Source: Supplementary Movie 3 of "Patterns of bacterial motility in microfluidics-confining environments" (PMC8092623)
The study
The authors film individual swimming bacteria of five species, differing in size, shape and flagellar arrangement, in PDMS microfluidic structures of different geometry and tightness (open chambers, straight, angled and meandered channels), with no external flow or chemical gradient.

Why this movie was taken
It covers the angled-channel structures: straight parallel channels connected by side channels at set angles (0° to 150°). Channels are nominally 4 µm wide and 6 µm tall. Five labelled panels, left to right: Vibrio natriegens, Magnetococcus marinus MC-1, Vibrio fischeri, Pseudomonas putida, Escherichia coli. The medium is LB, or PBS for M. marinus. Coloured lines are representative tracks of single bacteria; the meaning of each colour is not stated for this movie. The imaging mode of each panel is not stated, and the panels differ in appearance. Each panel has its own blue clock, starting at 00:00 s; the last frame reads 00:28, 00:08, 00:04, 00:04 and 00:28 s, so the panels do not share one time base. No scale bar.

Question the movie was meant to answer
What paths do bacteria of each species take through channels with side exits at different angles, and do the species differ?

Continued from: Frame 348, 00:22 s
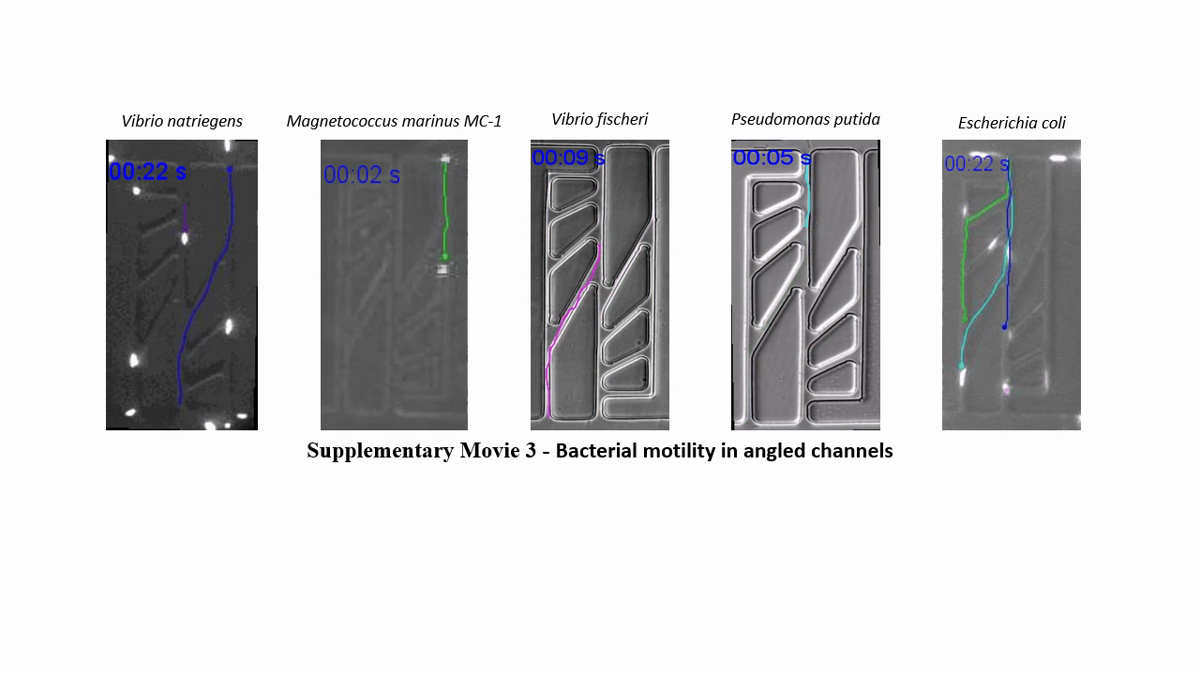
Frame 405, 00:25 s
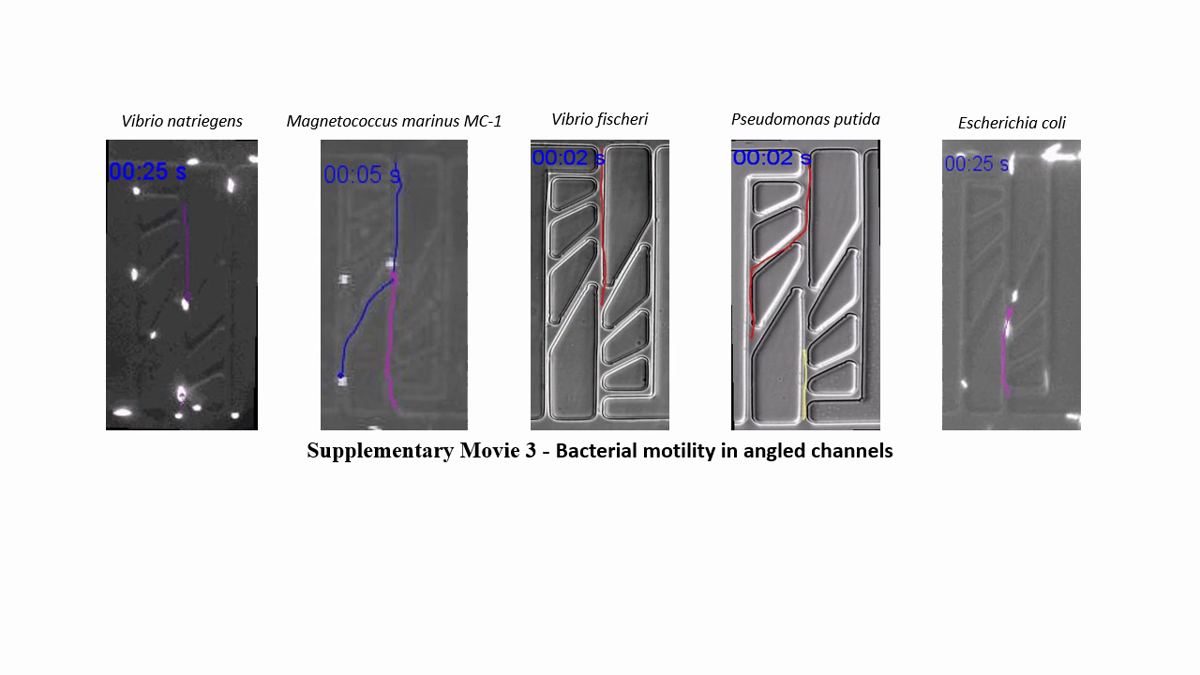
Two *V. natriegens* cells travelling together toward the clock end now separate. Their single bright image resolves into a pair: one stays straight along the outer channel, while the other edges sideways, apparently into the mouth of a forward-leaning passage, and advances only slowly. Wall contact probably set their directions, but the slow cell could also be adhering or thrusting weakly. In the opposite outer channel a cell covers about twice the distance of the tracked one, which creeps down the central channel past its side openings. Another has just entered from the far end, so a head-on meeting is possible.

In *E. coli*, the straight-going cell reaches the far end and leaves without using an exit. The rod that came from the far-end corner is now tracked: it turns toward the clock end, slides past that cell and then past a second oncoming rod at the junction, so long cells can share this narrow channel. Elsewhere, a rod rounds the clock-end corner from the outer channel, crosses the transverse passage and turns out through the central channel's mouth. Corners therefore delay some rods and let others through.

*M. marinus* retraces its known exit and head-on approach. *V. fischeri* and *P. putida* clips restart with familiar routes, adding no new evidence.

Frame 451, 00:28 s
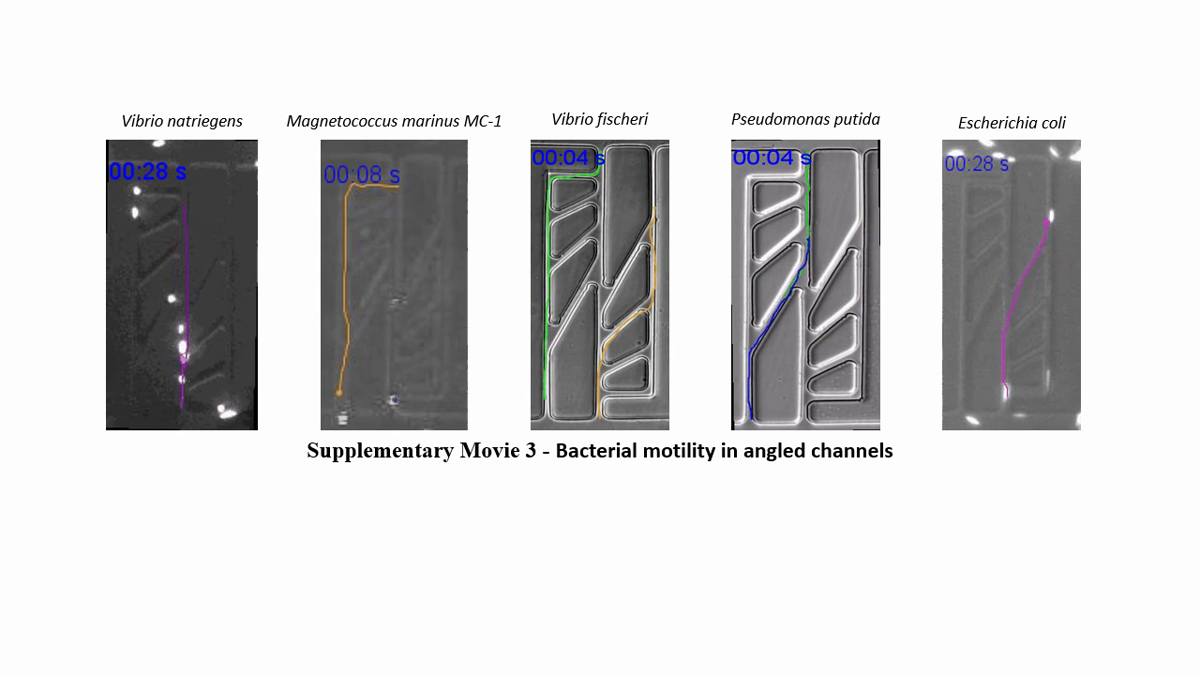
Opposed cells of *V. natriegens* and *E. coli* share narrow channels without blocking each other. The tracked *V. natriegens* meets several cells coming the other way in the central channel: its image merges with the leading opponent, which then emerges beyond it, and merges next with the brighter one behind, while it keeps creeping forward. Slow squeezing past is likely. The cell at the passage mouth does cross toward the central channel, slowly, while its former partner continues straight toward the clock end. The cell in the clock-end corner is still there, about 24 s after it arrived.

Two *E. coli* rods that met at the junction separate: the tracked one slides through a shallow, forward-leaning passage to the outer channel, and the other, which entered after the straight-going cell, goes on to the far end. In the far-end corner one rod remains, as it has since the start.

*M. marinus*, *V. fischeri* and *P. putida* repeat known routes. Overall, walls favour forward routes but do not dictate them; these few tracks, on unmatched clocks, cannot rank the species.

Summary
Each bacterium propels itself by flagella (not resolved here) while channel walls limit its headings, so a junction offers it a choice between continuing, turning and going back. All five species swam, and opposed traffic within single channels rules out uniform flow as the main driver. On the longest clock, *V. natriegens* took angled passages by 5 s, 11–13 s and 18–22 s, while another cell climbed the central channel past its exits by 16 s, nosed into the transverse passage, backed out and returned. *M. marinus* switched channels within 4 s, rounded corners, sometimes declined exits, and twice turned back on its own path (its clock, 6–9 s). *V. fischeri* ran straight, changed lane through the corner, took forward exits and once doubled back by about 150° (its clock, 7–8 s). Tracked *P. putida* took forward exits. *E. coli* used an angled passage by 4 s, reversed at 6–10 s, and later used several exits and both corners. *M. marinus*, *V. fischeri* and *P. putida* panels replay clips of about 16, 9 and 6 s. Sliding along walls could explain the forward turns; the reversals need reorientation, reversed thrust or a push.

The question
The movie answers this partly. It shows the paths clearly: cells run straight, take side exits that lean forward for their heading, or round corners, and all five species had used a side exit by 5 s on their own clocks. Forward exits dominate, but not without exception: one tracked *V. fischeri* took a backward-leaning passage, and cells of *M. marinus*, *E. coli* and *V. natriegens* reversed inside channels. Whether species differ is not settled. Routes overlap, and variation within species is large. Tracks are few and selected, three panels replay, and clocks and imaging differ, so neither exit preference nor speed can be ranked.

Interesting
First, cells turn back inside channels. One *M. marinus* reversed in mid-channel with no partner in sight, another on meeting an oncoming cell at a junction, and a tracked *E. coli* backed away after about 1.5 s beside an oncoming rod. Jammed *E. coli* in swarms escape by reversing (PMC7326100), and free MC-1 reorients in under 5 ms (PMC7010408). I am confident of the reversals, not of the mechanism. Labelled flagella at high frame rate would show whether motors switch. Since *M. marinus* swims both ways here, no magnetic field imposes one heading; rotating a controlled field would test its influence.

Second, corners detain some rods. A *V. natriegens* cell reached a corner at about 4 s and was still there at 28 s, and one *E. coli* stayed in the opposite corner throughout, although other *E. coli* passed or escaped within seconds. *M. marinus* and *V. fischeri* rounded such corners without stopping. Body length, adhesion or thrust into the wall could explain it, and a dead cell would look the same. Rounded and sharp corners, with a viability dye, would separate these.

Third, opposed cells pass in narrow channels: *M. marinus* at about 9 s on its clock, *V. natriegens* at 8–9 s, 13–14 s and 28 s, and *E. coli* even inside a side passage at 11–12 s. One *V. natriegens* also overtook another. They may use different walls or heights in the 6 µm depth. Merged images could hide rebounds or swapped identities, though speeds before and after favour passing. Fast three-dimensional imaging and shallower channels would test this.

